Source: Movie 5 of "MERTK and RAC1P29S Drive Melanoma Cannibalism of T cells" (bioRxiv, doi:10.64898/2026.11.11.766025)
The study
The authors co-culture human melanoma lines with Jurkat T cells (a leukaemia T cell line), living or heat-killed, and ask how the melanoma cells interact with them and what the RAC1 P29S mutation, cell-surface receptors and the actin machinery contribute.

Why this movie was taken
It is a magnified live confocal view meant to show melanoma membrane dynamics near T cells, which fixed samples may not preserve. The melanoma cells are IGR1, a patient-derived line with endogenous RAC1 P29S (label IGR1-RAC1P29S), grown on fibronectin. Left panel: melanoma cells labelled with CellTrace-CFSE (green) and Jurkat T cells, killed at 56°C for 30 min, labelled with CellTrace-Far Red (magenta). Right panel: the CFSE channel alone, inverted, so more dye looks darker. The caption also mentions brightfield, but no separate brightfield panel is seen in the two frames checked. Single z-slice, one image every 1.5 min; the printed clock runs from 0 to 171 min, relative to the first frame shown, not to the start of co-culture. Scale bar 20 µm.

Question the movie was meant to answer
How do the surface and shape of the melanoma cell behave around nearby T cells, and where are the T cells relative to it over time?

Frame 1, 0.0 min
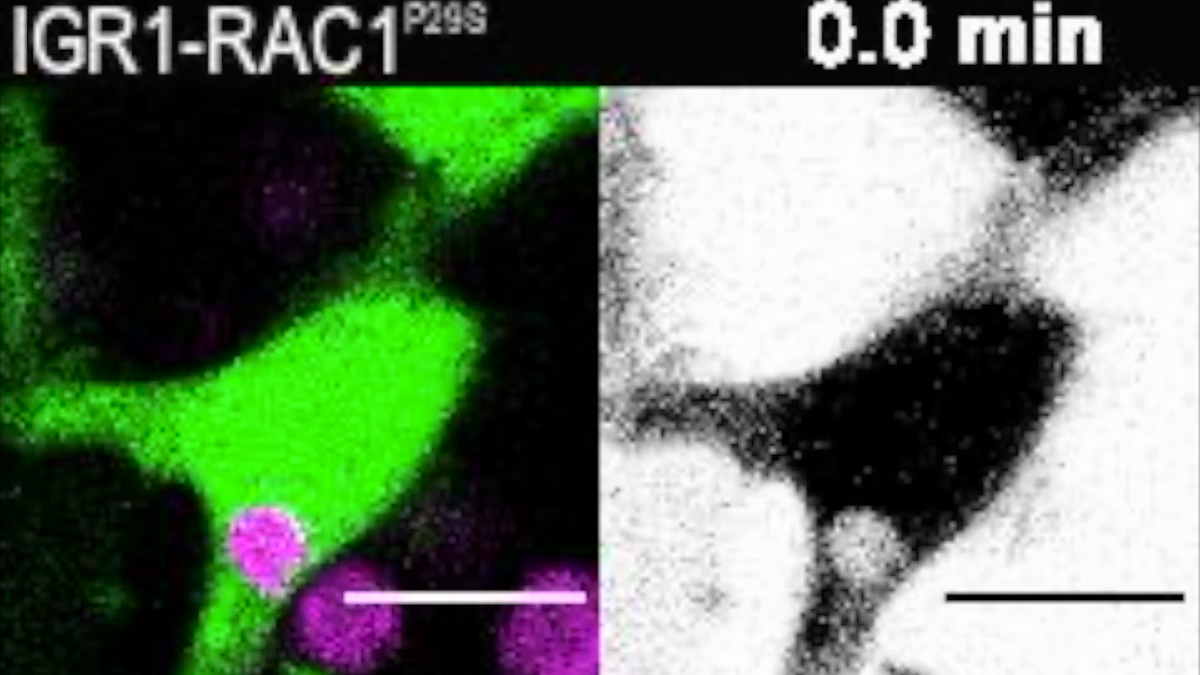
The system is a human melanoma cell meeting T cells that can no longer crawl, signal or kill. Heat has killed these Jurkat cells, so any active engagement must come from the melanoma side, although dead cells can still drift or be carried. IGR1 cells attach to fibronectin through integrins and shape their edges with actin. RAC1 normally switches on branched actin assembly through WAVE and Arp2/3. P29S makes RAC1 exchange nucleotide faster, so more of it is active, which in other work favours broad protrusions and ruffles. CFSE binds proteins throughout the cell, so it reports cytoplasm rather than membrane, and very thin sheets may escape detection. The movie asks how this surface behaves around T cells.

The central melanoma cell is well spread, with a thick body tapering into arms, one reaching toward a CFSE-labelled neighbour. One Jurkat cell already lies at the base of the lower arm, displacing the CFSE into a round cavity bordered by melanoma cytoplasm. It is about 6–7 µm wide, somewhat smaller than the Jurkat cell just outside the arm, perhaps through compaction or the level of the slice. It is probably engulfed or deeply pocketed, but one slice cannot show closure above and below, and its entry preceded this frame.

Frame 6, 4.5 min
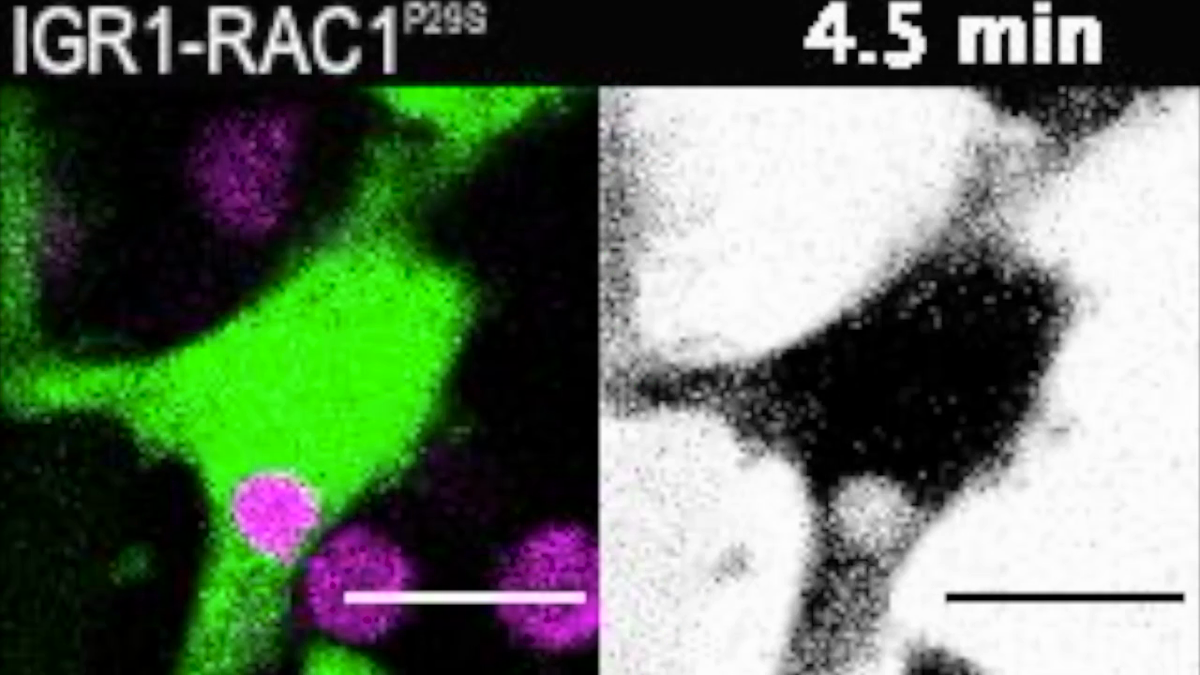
The melanoma cell is ruffling its free edge, pushing out and withdrawing thin sheets within minutes. At the corner of the body away from the engulfed Jurkat cell, a wisp appears at 1.5 min, widens into a pale, ragged flap a few micrometres long by 3.0 min, and is largely gone by 4.5 min, leaving small projections along that flank. The weak CFSE suggests a thin sheet holding little cytoplasm. Branched actin assembly downstream of RAC1 probably drives it, though this movie cannot assign it to P29S. No Jurkat cell in this slice touches that corner, so the ruffling may be spontaneous rather than contact-triggered.

The enclosed Jurkat cell keeps its place at the arm's base, still excluding CFSE. It shifts about 3 µm together with the melanoma body and outside Jurkat cells, so this is mostly field drift, not transport. Another Jurkat cell brightens above the body, probably as it enters the slice; a focus change could also explain the enclosed cell's slightly larger profile.

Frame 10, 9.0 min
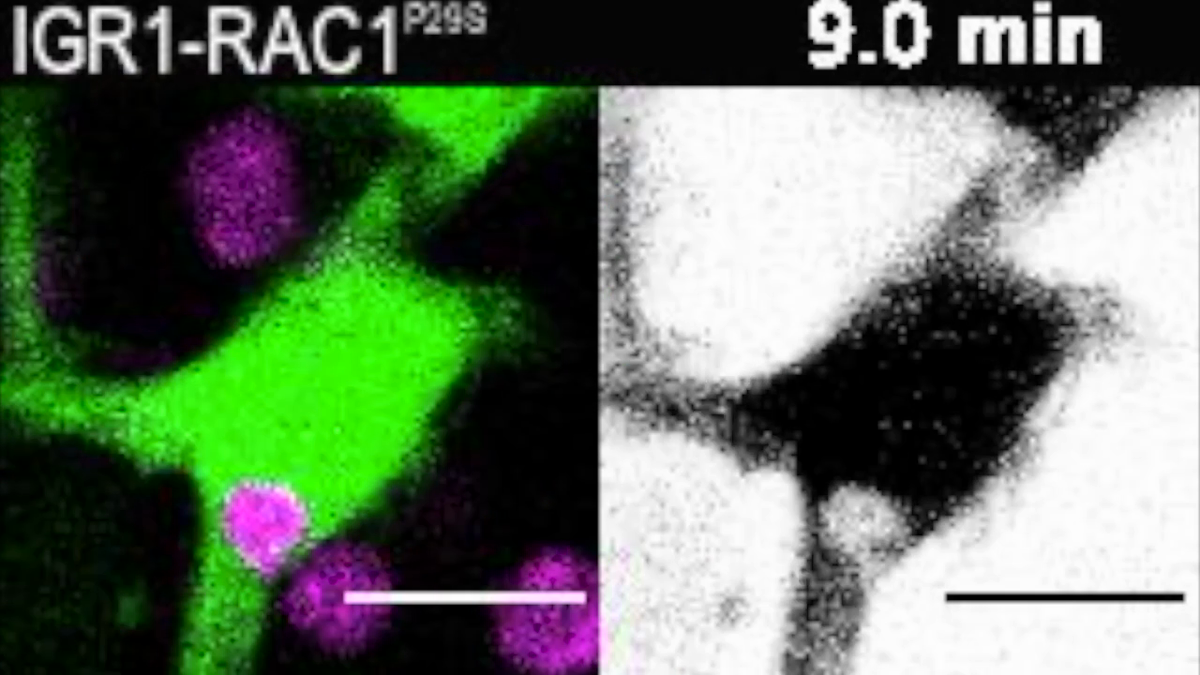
The melanoma cell ruffles again at the same corner, so this patch of edge seems to be a recurrent site of protrusion. After the first flap withdrew, a narrow projection extends there by 6.0 min, looks ragged at 7.5 min, and spreads into a pale flap about 4–5 µm long by 9.0 min, with a faint fringe along the flank below it. Repeated assembly and collapse of branched actin, probably RAC1-driven, would fit this few-minute rhythm. Still no Jurkat cell touches that corner in this slice.

The enclosed Jurkat cell stays at the base of the arm, shifting only 1–2 µm along with its surroundings. CFSE still borders most of the cavity, thinnest on the side facing the outside Jurkat cell. Faint CFSE within the cavity could be melanoma cytoplasm above or below it, but closure remains unproven. The Jurkat cell above the body changes from round to oval without visible contact; since it is dead, passive tumbling through the slice is likelier than active shape change.

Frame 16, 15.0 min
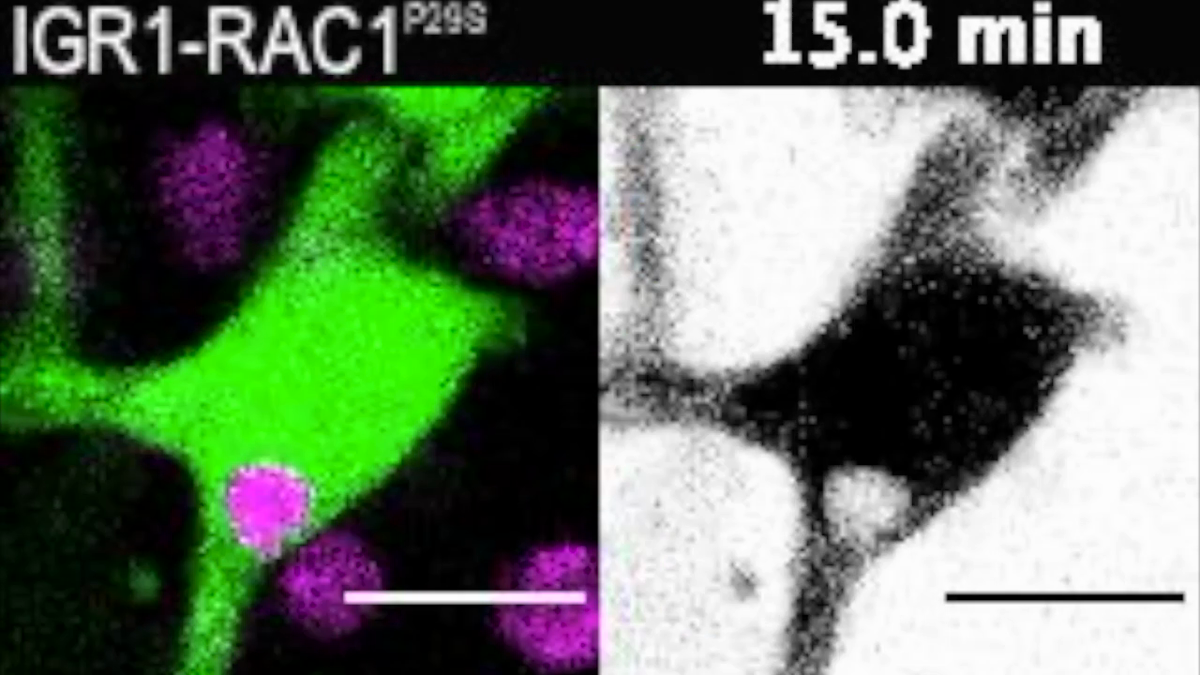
The melanoma cell keeps remodelling its edge, now with a dead Jurkat cell beside its most active corner. The earlier flap persists to 10.5 min and has largely withdrawn by 12.0 min. A faint CFSE wisp then reaches outward at 13.5 min, toward weak Far Red signal that first appeared at 12.0 min. By 15.0 min that signal is a bright, oval Jurkat cell just outside the corner, where only a short, hooked projection remains. The Jurkat cell probably settled or drifted into the slice. The wisp may have touched it, but capture or pulling is not shown. Because this cell could have been just out of plane earlier, its absence from the slice is weak evidence that the ruffling was spontaneous.

The arm toward the melanoma neighbour widens from about 4 to 7 µm, probably through spreading or cytoplasmic inflow, although a focus shift could contribute. The enclosed Jurkat cell stays put relative to the body.

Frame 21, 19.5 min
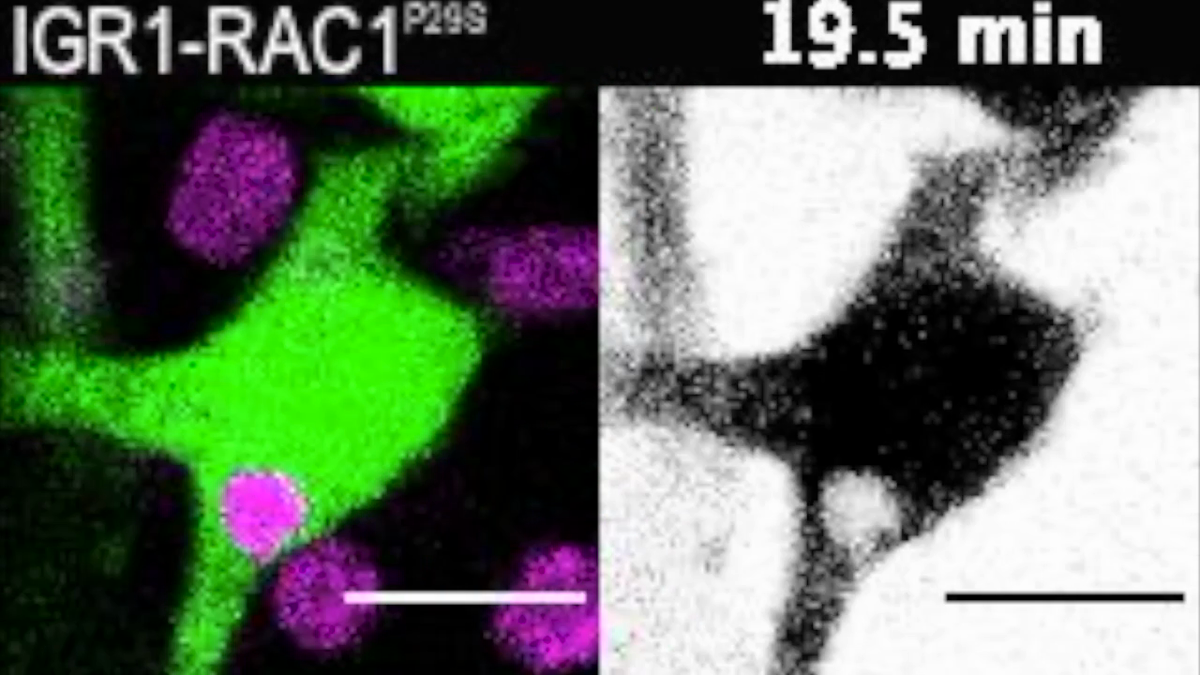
The melanoma cell completes another small ruffle without holding on to the dead Jurkat cell beside it. The hooked projection at the active corner shortens by 16.5 min, swells into a rounded, CFSE-poor cap about 2–3 µm across at 18.0 min, and has mostly withdrawn by 19.5 min. This fits renewed actin-driven protrusion and collapse, although a small bleb could look similar.

The neighbouring Jurkat cell almost leaves the slice at 16.5 min, then brightens again by 19.5 min, with a dim taper toward the corner. Such bobbing suggests a loose cell, so the earlier wisp probably did not secure it.

The arm toward the upper melanoma neighbour shortens by roughly 3 µm and ends bluntly, while the side arm thickens, mostly by 16.5 min. Retraction and cytoplasmic flow could explain this, but a focus change could too. The enclosed Jurkat cell remains in its cavity at the lower arm's base, consistent with stable retention.

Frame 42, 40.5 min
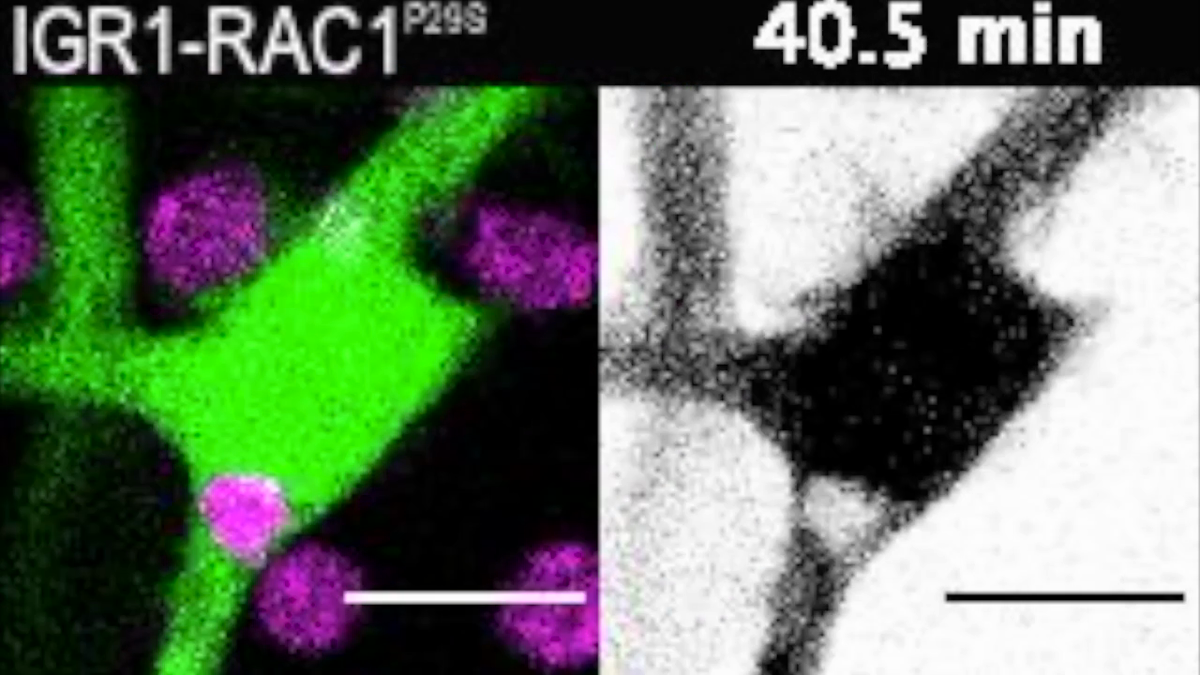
The melanoma cell is now ruffling on a second front, the flank facing the Jurkat cell above its body. Smooth until 27.0 min, this edge carries a faint CFSE fringe reaching toward that cell at 30.0 min, curls a sheet along its underside at 31.5 min, is smooth again at 33.0 and 37.5 min, and sends out wisps roughly 5 µm long beside and beneath it by 40.5 min. Branched actin probably drives them. The first sheet withdrew within about 3 min. The new ones flank the Jurkat cell on two sides without meeting around it, so they could be more probing or the start of a cup.

The upper arm, blunt at 19.5 min, tapers and lines up with the neighbour's process by about 27.0–30.0 min, then thickens, so its earlier shortening was temporary. Both cells carry CFSE, so overlap cannot be told from contact. The body's flanks straighten, perhaps under tension between arms.

The enclosed Jurkat cell stays put, supporting stable retention. Far Red signal also overlaps CFSE at the upper arm's base, without a clear cavity; it could be material above or below the arm, or a body already held mostly outside this slice.

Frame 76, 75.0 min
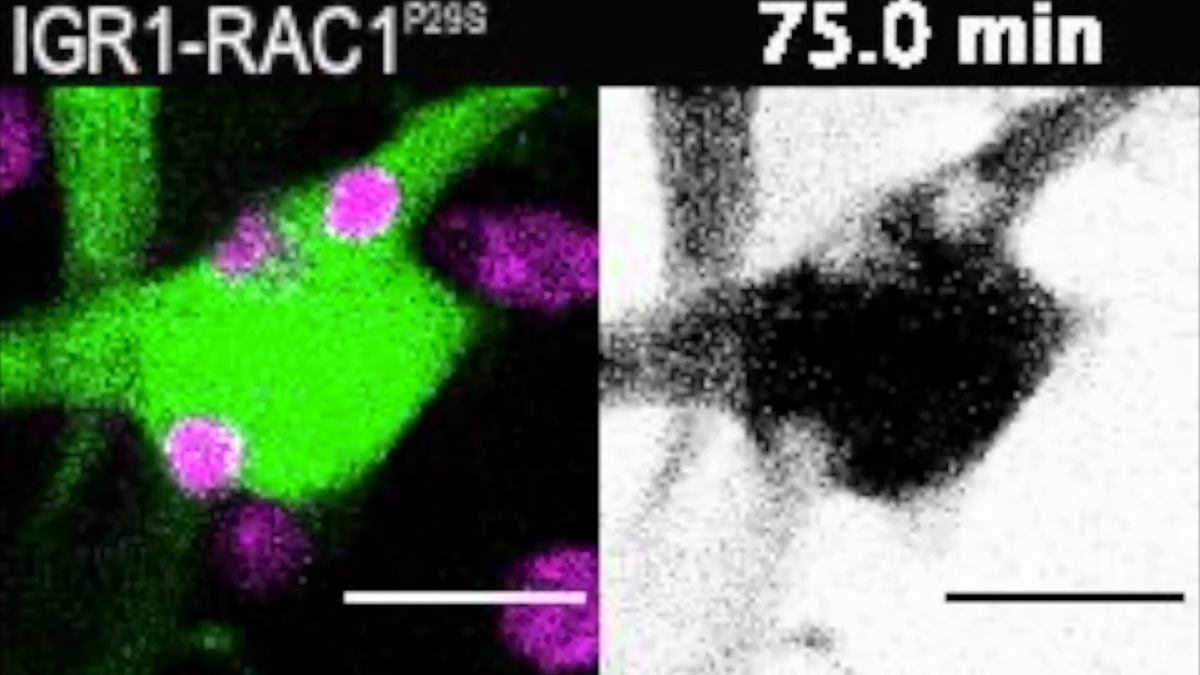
The melanoma cell engulfs the free Jurkat cell its flank was probing, through a phagocytic cup. At 42.0 min a thin CFSE ring, continuous with the flank, encircles the whole cell in this slice. By 43.5 min the ringed cell is pressed into the flank, by 45.0 min it lies in a recess, and by 46.5 min in a round cavity with a thin CFSE rim outside. It moves about 5 µm inward in 3 min. A dead cell cannot crawl in, so melanoma sheets wrapped it and then drew it in, probably by branched actin and contraction. Macrophages form Fcγ-receptor cups equally fast, in 2–3 min (PMC7948798). Closure above and below the slice is unseen. Its profile falls from about 9 to 5–7 µm, through squeezing or a changed slice.

The diffuse Far Red at the upper arm's base rounds up from about 49.5 min and becomes a 6 µm body in a clear CFSE cavity by 60–64.5 min, so a third Jurkat body is probably held there; its entry is not shown.

As the cup closes, the body rounds and the lower arm fades, leaving only faint signal by 54.0 min, probably through retraction. The originally enclosed Jurkat cell shifts about 6 µm with that edge while a distant Jurkat cell stays nearly still, favouring carriage by the melanoma cell over field drift.

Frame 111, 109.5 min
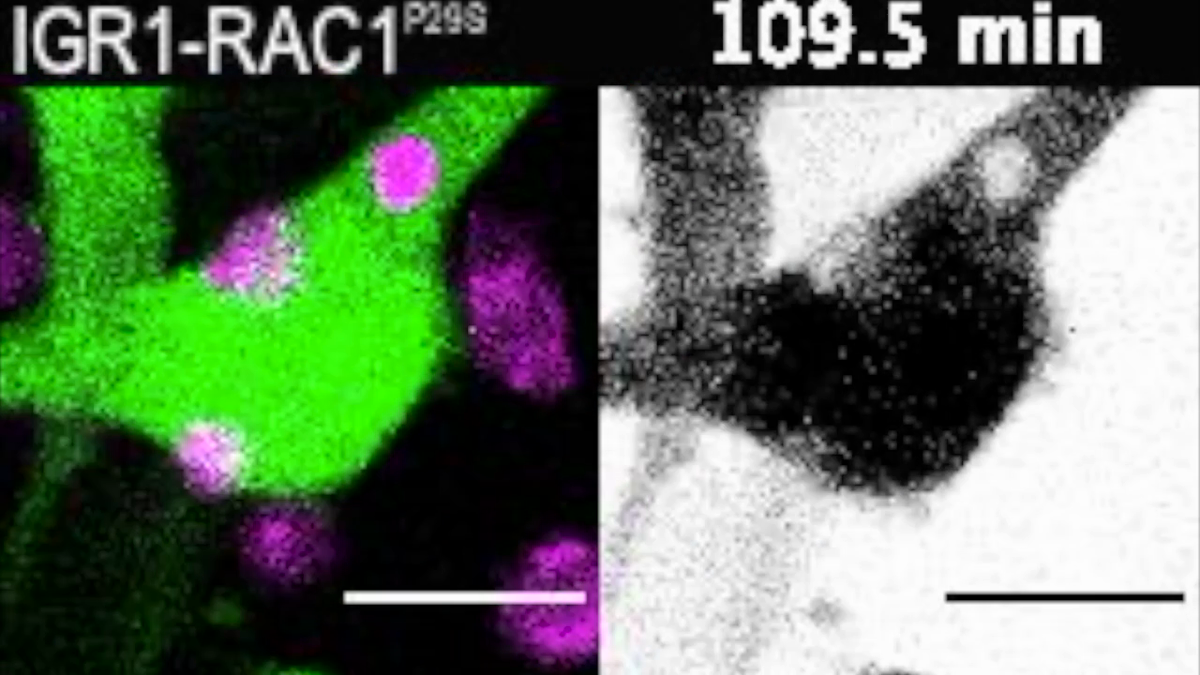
The melanoma cell holds on to its engulfed Jurkat bodies and keeps probing a free Jurkat cell without engulfing it. The Jurkat body in the upper arm stays in a round cavity, now ringed by CFSE on every side in this slice. It sits about 4 µm farther out along the thickened arm while a distant Jurkat cell barely moves. This supports internalisation and carriage by the arm, probably with cytoplasmic flow or stretching, but one slice cannot show closure above and below.

The Jurkat cell taken in at the flank stays just beneath that edge. Its rounded pocket keeps a thin CFSE rim on the free side through about 99 min, then becomes a broad patch of Far Red mixed with CFSE. Melanoma cytoplasm probably now lies above or below part of it, as the engulfed cell or the slice shifts; a cup that is still partly open cannot be excluded.

The active corner rounds off, yet faint wisps recur there at 90, 94.5–96 and 108 min, some overlapping the free Jurkat cell. That cell dims, brightens and turns alongside the flank, so contact is likely, but it is not visibly drawn in.

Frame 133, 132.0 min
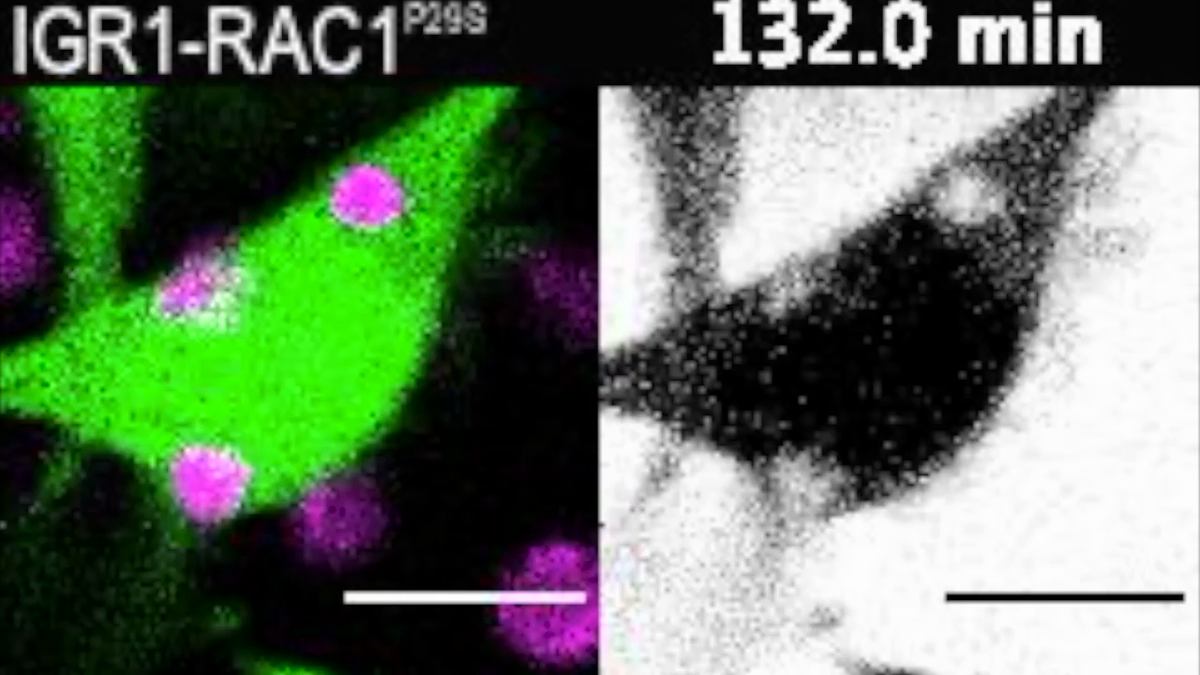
The melanoma cell turns ruffling into lasting spread on the side facing the free Jurkat cells. A spiky projection at 114 min and fringes at 120 min give way to a pale flap several micrometres wide at 124.5 min and a sheet along the arm by 127.5 min. By 132 min, CFSE-rich cytoplasm fills the notch between arm and body, leaving a tapered flank with new wisps beyond it. Branched actin probably advanced the edge, adhesions may have held it and cytoplasm followed, although a focus shift could contribute.

The Jurkat cell beside this front dims and lies farther out, so it was not captured; the one below comes to abut the body.

The Jurkat body in the arm stays in its cavity but shifts about 4 µm back toward the melanoma body, consistent with carriage as the arm reshapes. The engulfed flank cell stays near the free edge, largely overlaid by CFSE. The original Jurkat cell is retained too, in a pale cavity at the body's edge with a dim CFSE rim on its free side, so a thin melanoma layer probably still covers it there.

